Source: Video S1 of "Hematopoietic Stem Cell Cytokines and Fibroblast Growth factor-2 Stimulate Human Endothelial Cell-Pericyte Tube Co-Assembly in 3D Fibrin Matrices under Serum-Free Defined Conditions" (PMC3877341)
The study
The authors culture human umbilical vein endothelial cells together with human brain vascular pericytes inside 3D fibrin gels, in serum-free medium of defined composition, and test how added growth factors and cytokines affect the behaviour of the two cell types.

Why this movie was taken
It is part of the basic description of the co-culture. Endothelial cells carry membrane-targeted AcGFP (green); pericytes carry mCherry (red). Endothelial cells were pre-treated for about 20 h with VEGF and FGF-2, then both types were mixed at random as individual cells in the gel, at about 4 endothelial cells per pericyte. The gel contains stem cell factor, interleukin-3, SDF-1α, Flt-3 ligand and FGF-2. Single panel, inverted fluorescence microscope, so cells at other depths appear blurred. The caption gives 0-72 h of culture; the methods suggest one image every 10 min, and the movie plays at 16 frames/s. No clock or scale bar is visible in the first and last frames.

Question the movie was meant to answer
How do the shape, position and arrangement of each cell type change over three days, and how do the two types behave relative to each other?

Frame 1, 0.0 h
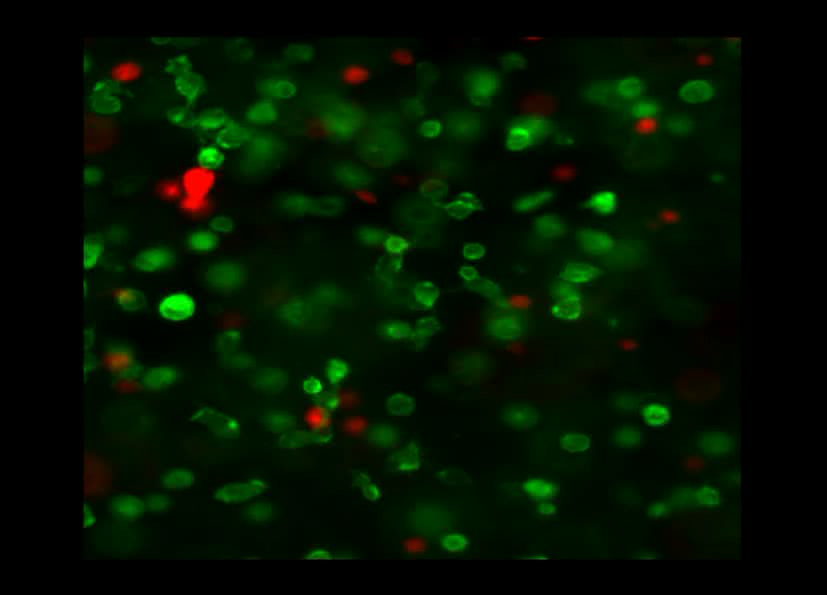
The endothelial cells and pericytes begin as a dispersed mixture, without a vessel network, so any network must be built from single cells. Fibrin, the provisional matrix of wounds, gives both types something to grip through integrins. In related 3D cultures, endothelial cells hollow out intracellular vacuoles, join with neighbours and open lumens, using membrane-bound proteases to clear tunnels in the matrix. Pericytes then migrate to these tubes, drawn partly by endothelial PDGF-BB, and help stabilise them and deposit basement membrane. With no serum, the experiment asks what the defined factors (SCF, IL-3, SDF-1α, Flt-3 ligand and FGF-2), after VEGF/FGF-2 priming, allow each cell type to do.

At this point most endothelial cells are still rounded, their membrane AcGFP outlining separate rings. A few have begun to engage the gel: some are elongated or carry short pointed protrusions, and several touch in small groups or short chains, which may be chance neighbours from mixing or early contacts. The less numerous mCherry pericytes are compact, without evident long processes, and scattered, apart from one bright clump. Some overlap endothelial cells, but in this widefield view that may be only superposition in depth. No continuous tube or lumen is evident.

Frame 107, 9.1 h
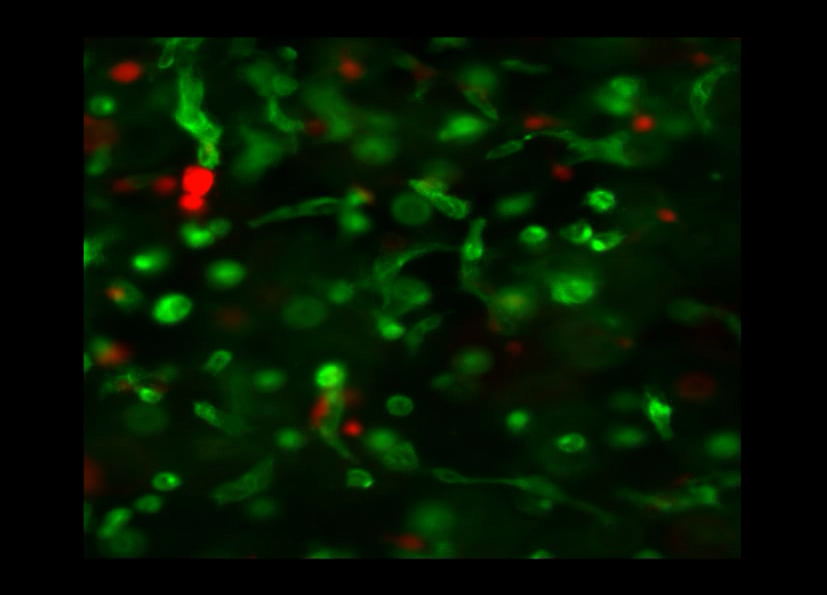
The endothelial cells are moving from single rounded cells to multicellular cords, the first step of vessel assembly. The chain beside the bright pericyte clump, uncertain at the start, proves to be a lasting contact: its separate membrane rings draw together into one continuous cord by about 6 h. Near the centre, two neighbouring endothelial cells touch by 3 h, then lengthen as a unit. Elsewhere cells become spindles with long, thin processes, mostly after about 4 h. This delay probably reflects the time needed to build integrin adhesions and start proteolysis of the fibrin, with actin-driven protrusions then pulling cells along and into contact, where cadherin junctions could hold them. Many endothelial cells remain round, so the response is uneven.

Most pericytes stay compact and nearly in place. A few extend or shift: one below the central pair stretches from about 6 h and comes to overlap endothelial cells, although depth superposition leaves true contact unproven. Endothelial cells therefore lead so far, and no open lumen is clear.

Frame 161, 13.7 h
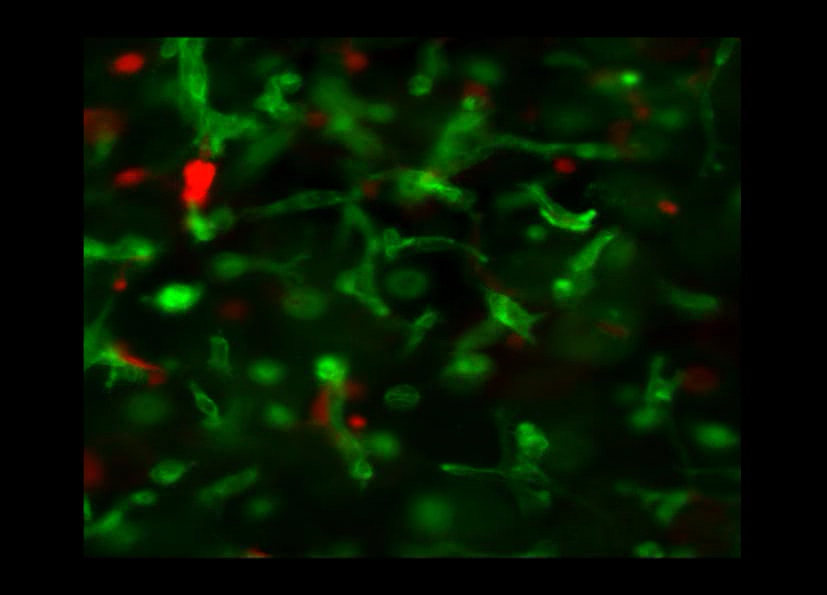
The endothelial cells are now linking short cords into branches, but many contacts are still being tested and remodelled. Above the centre, a group sends a process toward the cell on its left, while a long extension from the right comes to meet the group by about 13 h. The cord above the bright pericyte clump grows a side branch by about 12 h. By contrast, the central elongated endothelial cell travels downward, shortens after about 12 h and puts out new spikes, while a neighbour's arched process reaches into the place it left. This suggests actomyosin pulling the rear forward, with the next cell perhaps reusing a tunnel cleared in the fibrin.

Pericytes are starting to respond. A thin mCherry process appears along that vacated path from about 11 h, and a pericyte at the left stretches beside endothelial cells by 13 h. Shared tracks or endothelial PDGF-BB could guide them; neither is shown. Open lumens remain unproven.

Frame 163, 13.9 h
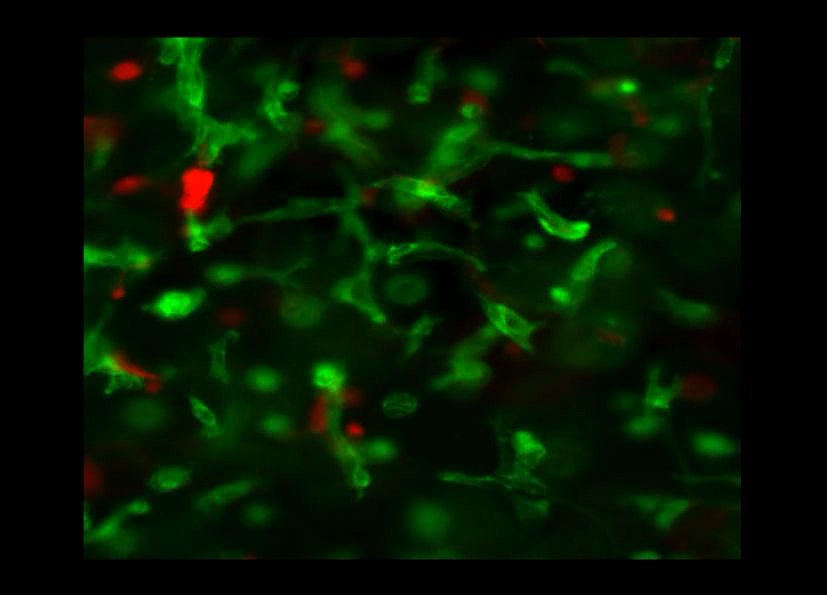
The network holds its layout over this short interval, while endothelial cells keep adjusting their tips. Nearly everything, pericytes and endothelial cells alike, shifts together by the same small amount, so this is movement of the gel or stage, not migration.

Against that shared shift, a small endothelial cell left of centre pushes out a short hooked process, and the curved cell right of centre loses its upturned tip and becomes smoother. Such quick extension and withdrawal fits actin-driven probing of the fibrin, with only some protrusions gaining lasting adhesion. The long process reaching toward the endothelial cells below the bright pericyte clump looks more continuous, but a slight focus change could explain this, so a new junction is not established.

The pericytes keep their shapes and places relative to the endothelial cells, including the stretched one at the left. Cord connections and pericyte association therefore change over hours, more slowly than the tips. No open lumen is clear.

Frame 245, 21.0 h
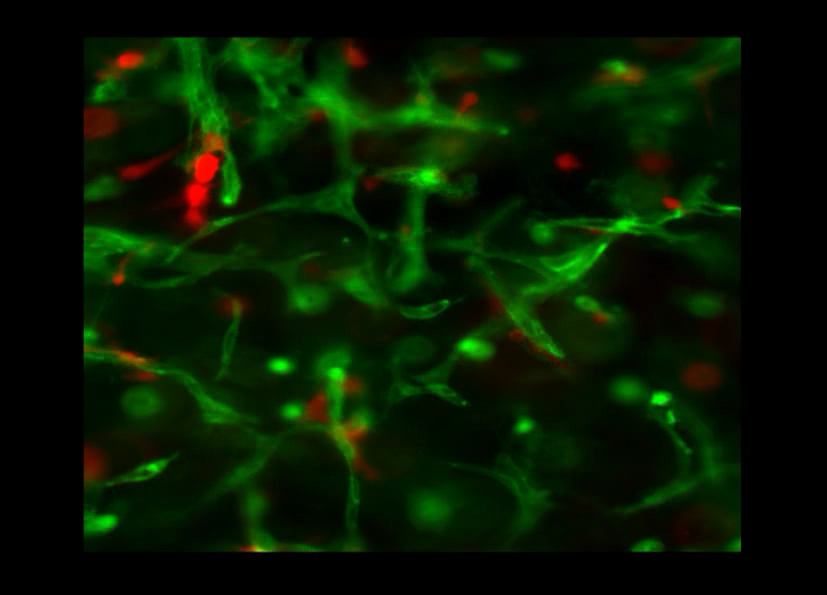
The endothelial cells now join their short cords into longer branches, largely by whole cells migrating into existing groups. The central cell with the arched process abandons that path, moves right from about 15 h and merges with the right-hand group by 20 h, and this group sends a tapered arm toward the column. The spindle-shaped cell that had travelled downward stretches back up from about 19 h, along a path where mCherry already lies, and meets that arm by about 20.5 h as a long diagonal arm. From about 17 h, the group above the centre drives a thick process downward. The endothelial cell below the bright pericyte clump slides up beside it after 19 h, apparently joining the upper cord. At the lower left, separate cells become long cords. Tip traction and cleared fibrin tracks could explain this recruitment, but neither is labelled.

Pericytes follow unevenly: one stretches beside the spindle, others stay along the lower cord, and the bright clump spreads into a row. mCherry overlap with endothelial cells, about chance until 19 h, is roughly 1.5 times chance by 21 h. Some endothelial cells become small and bright, perhaps failing to survive. Paired membrane edges could be wider cords or flattened cells, so lumens remain unproven.

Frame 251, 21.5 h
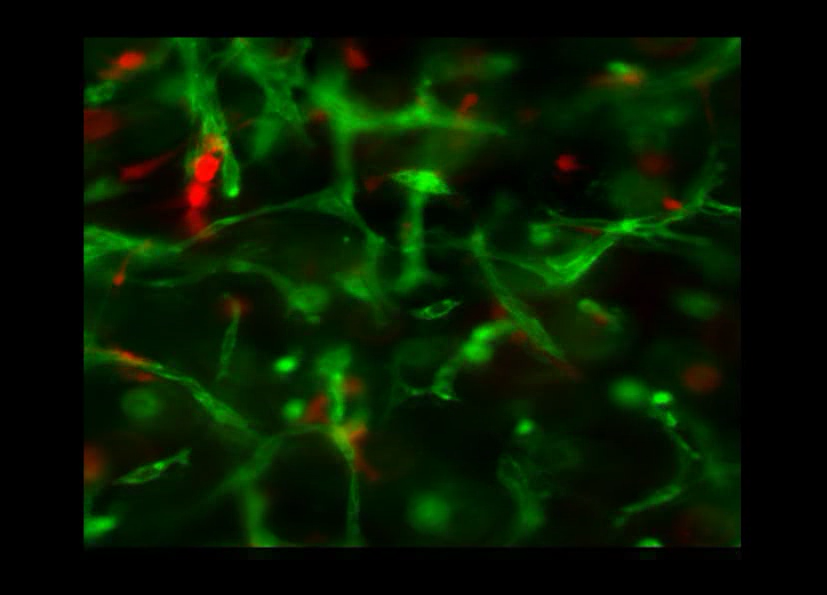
The endothelial cells are pruning as well as connecting: some processes that do not hold are pulled back while a few links gain substance. The bright cell at the head of the central column draws in its frayed processes on both sides and becomes a compact spindle, and the small curved cell below shortens. Actomyosin contraction against weak fibrin adhesions would explain such quick withdrawal. The bridge from the column to the right-hand group thins to a thread. That group's upward arm also dims, but it blurs as the field shifts, so its withdrawal is not established, and the same shift may exaggerate the bridge's thinning.

Meanwhile the rounded bright cell below the right-hand group lengthens toward that group's long arm, and its lower-left neighbour draws up to it, so the three now look like a chain; depth overlap leaves the junctions unproven. The group above the centre thickens its descending process.

Pericytes largely keep their positions, so this rapid remodelling is mainly endothelial. Open lumens remain unproven.

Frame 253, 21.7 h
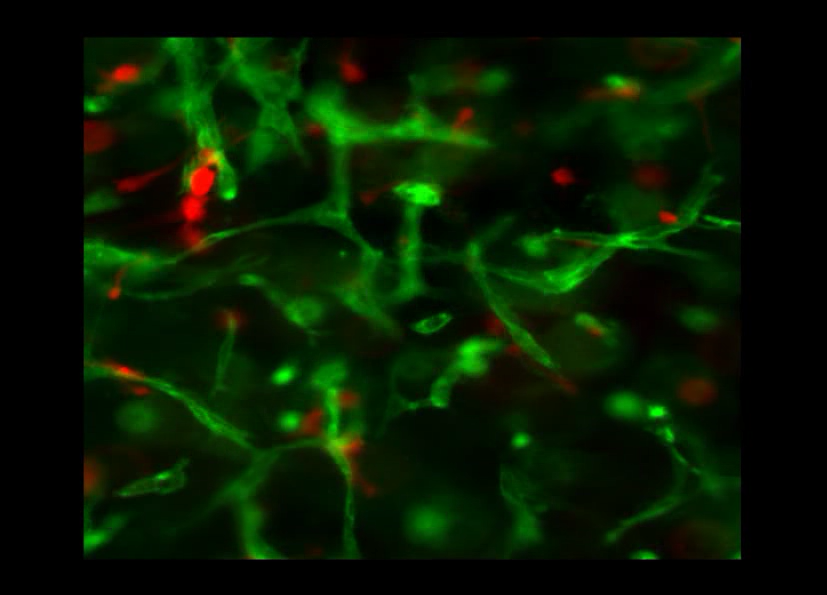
The network keeps its connections over these few minutes, while individual endothelial cells go on reshaping their edges. The field shifts together again and several out-of-focus structures sharpen, so only changes relative to neighbours count as cell behaviour. The upward arm of the right-hand group is clearly visible, so it has not withdrawn, and the thin bridge to the central column also persists.

The bright cell heading that column loses its pointed right-hand tip and becomes blunter, continuing its earlier rounding. The lowest cell of the chain below the right-hand group likewise draws in its spikes. Local actomyosin contraction, with weak adhesions letting go, could explain both. By contrast, the endothelial cells left of the column's foot now show a broader, more continuous process pointing down and right, perhaps a new extension, although focus could contribute.

Pericytes hold their places beside the cords, with no clear new recruitment. Lumens remain unproven.

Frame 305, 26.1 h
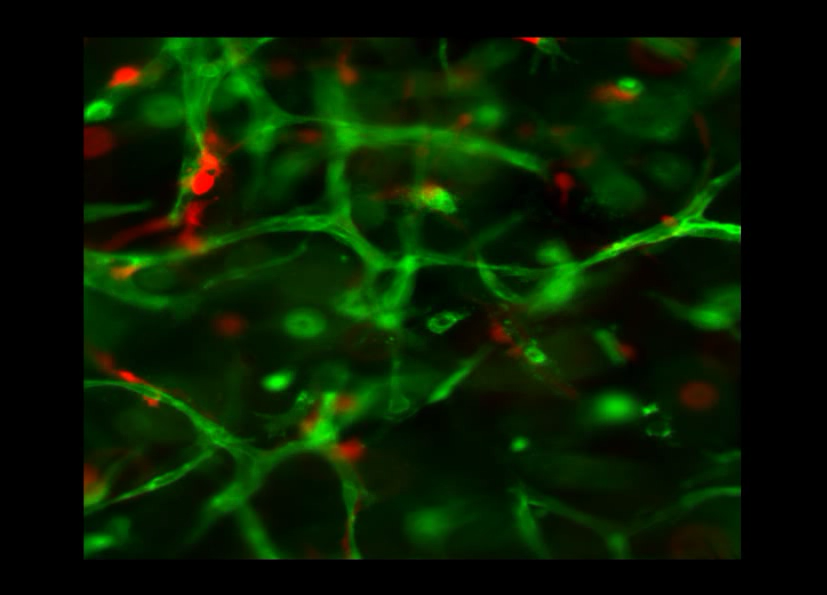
The endothelial cells are consolidating into a branched network, keeping some links and dismantling others. The thread between the central column and the right-hand group, which had looked close to being lost, brightens into a continuous cord by about 23.7 h and stays unbroken to 26 h, so one path now crosses the field. The upper cord's arm advances until about 24 h, stopping near a compact pericyte, and its other side joins the upper-left group. A cell from the chain below stretches past the long diagonal arm from 24.7 h and apparently joins the right-hand cord.

The lower part of that diagonal arm turns beaded from 23 h and breaks into specks and a ring-like remnant, while its upper part remains a smooth curved piece. Apoptosis is possible, but a torn, retracting tail could look the same. The cell heading the column loses its stalk by 26 h yet stays compact and intact, and an mCherry pericyte comes to overlap it from about 25.4 h.

Pericytes lengthen along the lower-left cords, suggesting endothelial guidance. Paired membrane edges fit widening cords, but not proven lumens.

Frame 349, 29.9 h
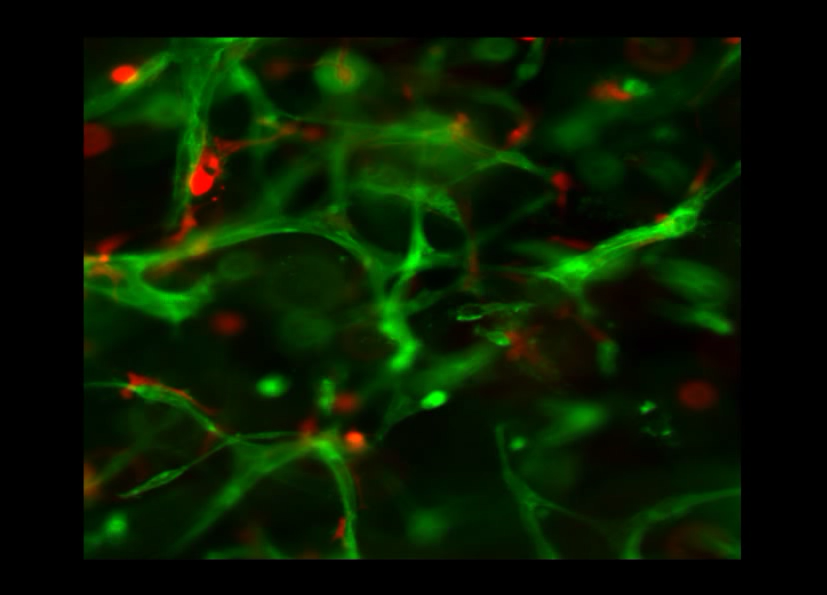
The endothelial cells are still rerouting the network, and the cross-field link fails: the bridge thins from about 27 h and parts by 28.5 h. The left stump shortens towards the column while the right-hand cord thickens, absorbing the curved upper piece of the diagonal arm by about 27.5 h. Tension exceeding the strength of a thin junction would fit; by 29.9 h the right-hand cord sends fine processes back across the gap.

Meanwhile the column gains other partners. Its foot advances downward from about 27 h and thickens. The compact cell that had headed the column spreads again from about 28.9 h and meets the column's top by 29.9 h, so its rounding was reversible. The small ring-like cell lengthens, then becomes a ragged strip, so it may have been alive and migrating before failing. The spindle below rounds up.

Pericytes become more active: the one overlapping the compact cell sends a process around it and across the bridge's path from about 27 h, before the cell spreads and the bridge parts, and the bright clump extends towards the upper cord. Whether this process follows endothelial signals or affects either event is unknown. Lumens remain unproven.

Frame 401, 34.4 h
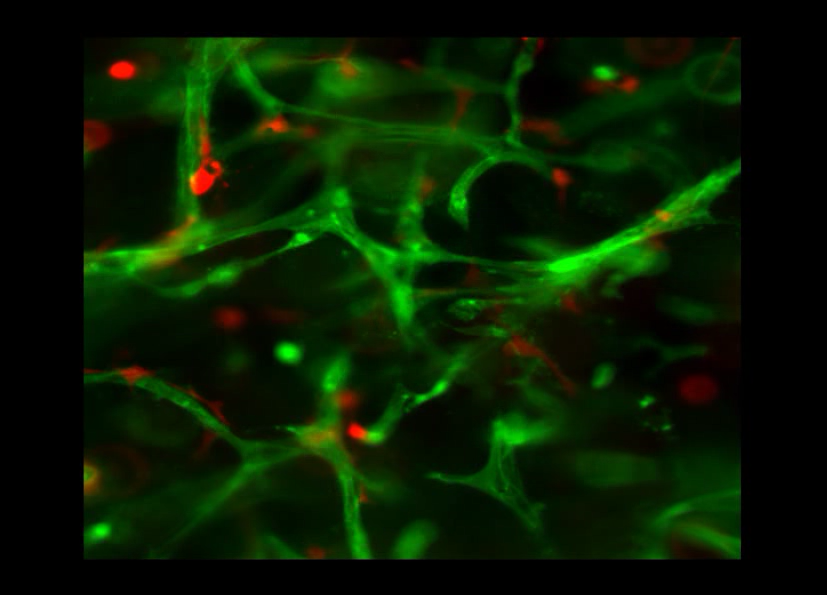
The endothelial cells are rebuilding lost links and handing a cell from one branch to another. The right-hand cord's fine processes multiply and reach back across the gap by about 32 h, and a thin strand rejoins the column by about 33 h, with a fainter second strand below it, perhaps along fibrin already cleared by the broken bridge. A thread from the upper cord reaches the column's head cell by about 30.5 h and thickens until the two are continuous by 32 h. The head cell then releases the column by 33 h and hangs from the upper cord as a curved arm with a free tip, so traction from the new partner probably outweighed its old anchors.

At the left, an endothelial process elongates until about 33 h, meets the arched cord and stays attached, thinning as if under tension; the gap enclosed is matrix, not a lumen. A strand from above joins the upper cord by about 33.6 h. The lower-right branched cell loses its thread to its neighbour, the lower-left spindle withdraws into its junction, and the rounded spindle re-elongates, so its rounding was reversible.

One pericyte stretches diagonally beside the debris, and thin mCherry runs with the lower bridge strand, but most pericytes hold position, so endothelial cells drive this remodelling.

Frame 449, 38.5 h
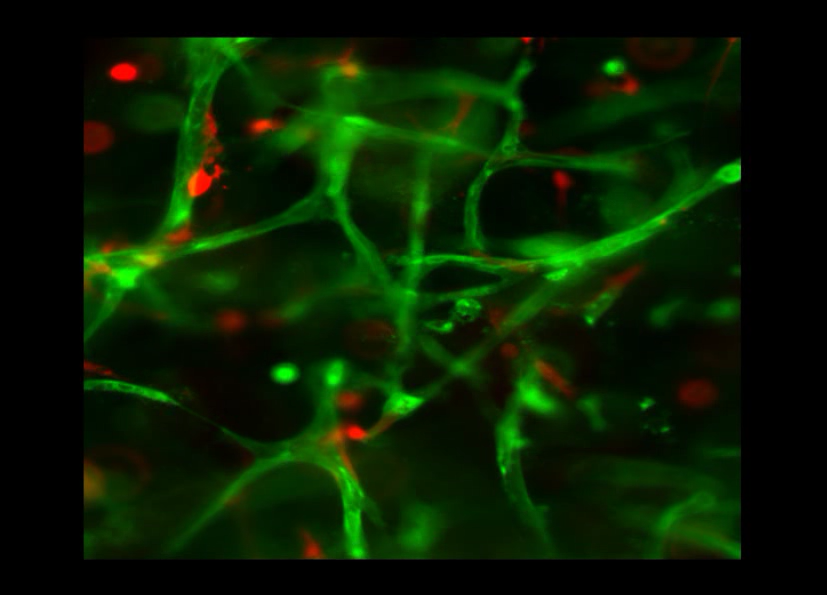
The endothelial cells are trading short-lived contacts for better-connected branches. The upper cord's curved arm straightens and lengthens from about 36 h until its free tip apparently reaches the restored bridge at 38.5 h. That bridge thickens, and the thin strand already lying below it strengthens after about 37 h. A broad diagonal cord also becomes clear, and the spindle near the small bright pericyte compacts where this cord and the column's descending foot appear to converge. These crossings lie at different depths, so not all need be junctions.

Other parts give way. The left loop opens by 35.1 h, and its process withdraws. The lower-left cord thins to a thread, and the lower-right cell loses its side arm. Tension along the strengthening paths could straighten cords while weak adhesions fail.

Pericytes associate more closely at the centre: mCherry overlaps the bridge from about 36 h, and another process points to the compacted cell. Recruitment is plausible, perhaps through PDGF-BB. Paired membrane edges along the arm suggest a tube, but lumens remain unproven.

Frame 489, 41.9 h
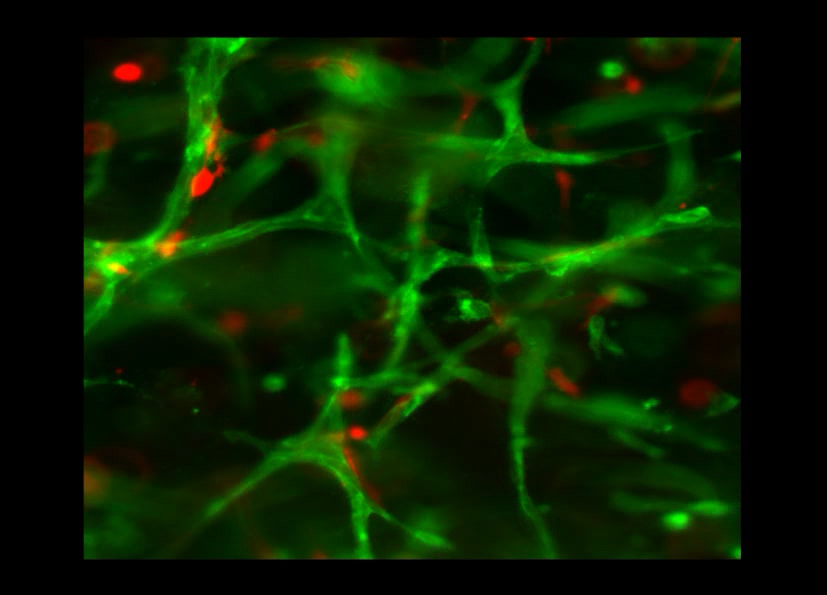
The endothelial cells are handing links from one branch to another, so connections change through whole-cell movement as well as tip probing. The upper cord's arm thins at its top from 39 h while its body gathers on the restored bridge; by 41.9 h only a beaded tail remains and the cell sits as a spike on the bridge. Its tip contact was therefore probably adhesive enough to pull against, and the upper cord, relieved of it, shrinks to a compact, webbed junction. The bridge's attachment to the column broadens into an arch, though its lower strand fades.

Elsewhere anchors fail: the diagonal cord from the upper left tapers to a thread, the far-left cell loses its thread by 39.6 h and withdraws, and the right-hand cord's outer end pulls in after 40 h. The compacted spindle re-elongates along the diagonal cord, and a new side branch grows from the lower-left cord.

Pericyte mCherry lengthens along the right-hand cord and stays beside the spindle, fitting continued recruitment. Lumens remain unproven.

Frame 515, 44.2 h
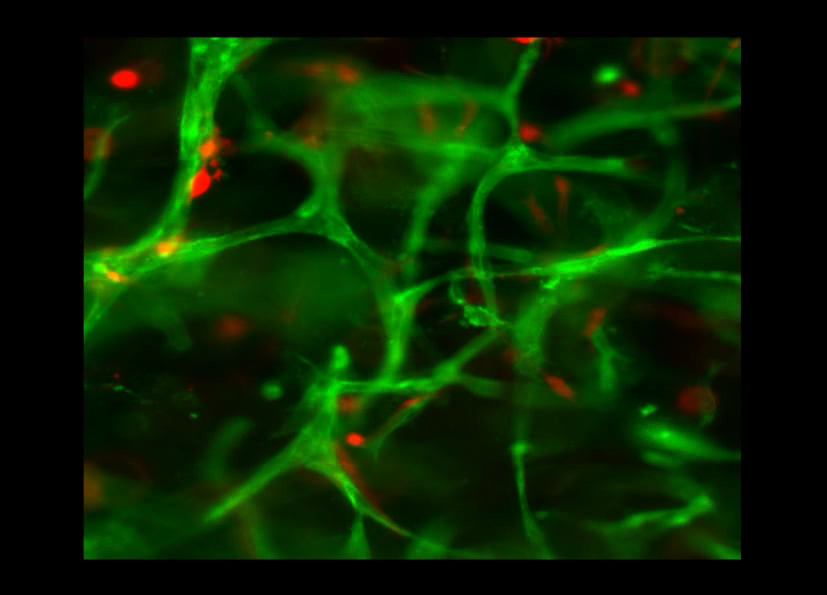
The endothelial cells quickly rebuild a link they had just given up. The upper cord sends a process down from about 42.3 h, the spike on the bridge reaches up to meet it, and by 43 h they form one curved branch. It smooths and widens by 43.8 h, and its lower end passes the bridge towards the diagonal cord. The speed suggests reuse of a tunnel already cleared in the fibrin, so the arm's loss was only temporary. The upper-left cord, which had tapered to a thread, likewise thickens into the column's head. The thick descending branch gathers upward to the right-hand cord while its lower part thins, as expected if cell bodies move along existing tracks.

The right-hand cord's outer cell rounds up at 43.0–43.4 h, then re-elongates with a long process, so this was reversible contraction.

One pericyte process swings off this cord after 43 h and becomes a separate mCherry streak, so association is not permanent. Paired edges along the curved branch suggest a tube, but lumens remain unproven.

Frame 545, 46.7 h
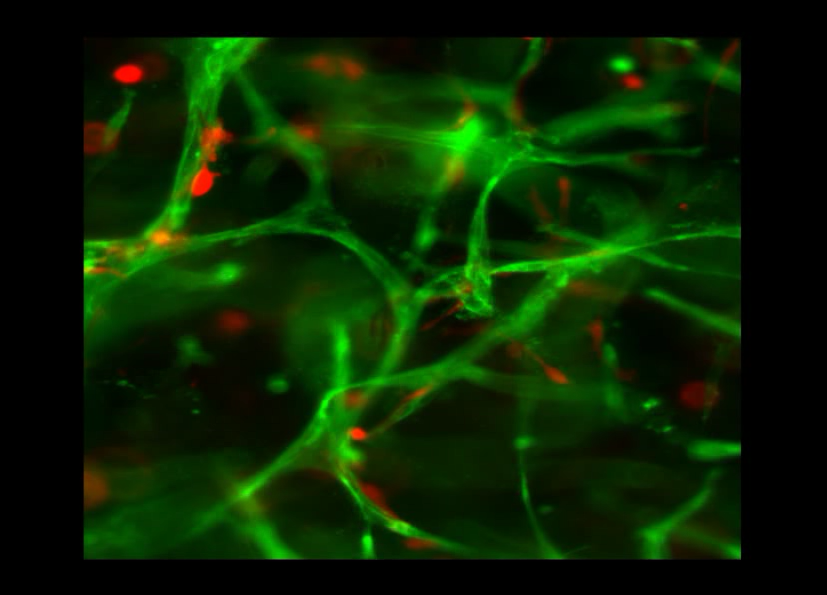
The endothelial cells exchange a steep link for a stronger diagonal one, while pericytes become visibly mobile. The thick branch descending from the right-hand cord merges with the lower-left diagonal cord by about 45.5–45.9 h, giving a broad continuous route, although their depths may differ. Meanwhile the branch left of the curved one thins, then parts from the column by 46.3 h: its body gathers brightly at the top and its lower part shrinks to a knobbed end, as expected from actomyosin contraction after an anchor fails. The curved branch also releases the diagonal cord after 45.9 h and draws back to a webbed foot at the bridge. That foot incorporates the ragged strip I described as failing, so some of it may be living membrane.

One pericyte moves toward the parting branch, reaches across at 45.9 h and overlaps it by 46.3 h. The compact pericyte above the upper cord elongates along its ascending arm. Both fit recruitment, but contact and PDGF-BB guidance are unproven, as are lumens.

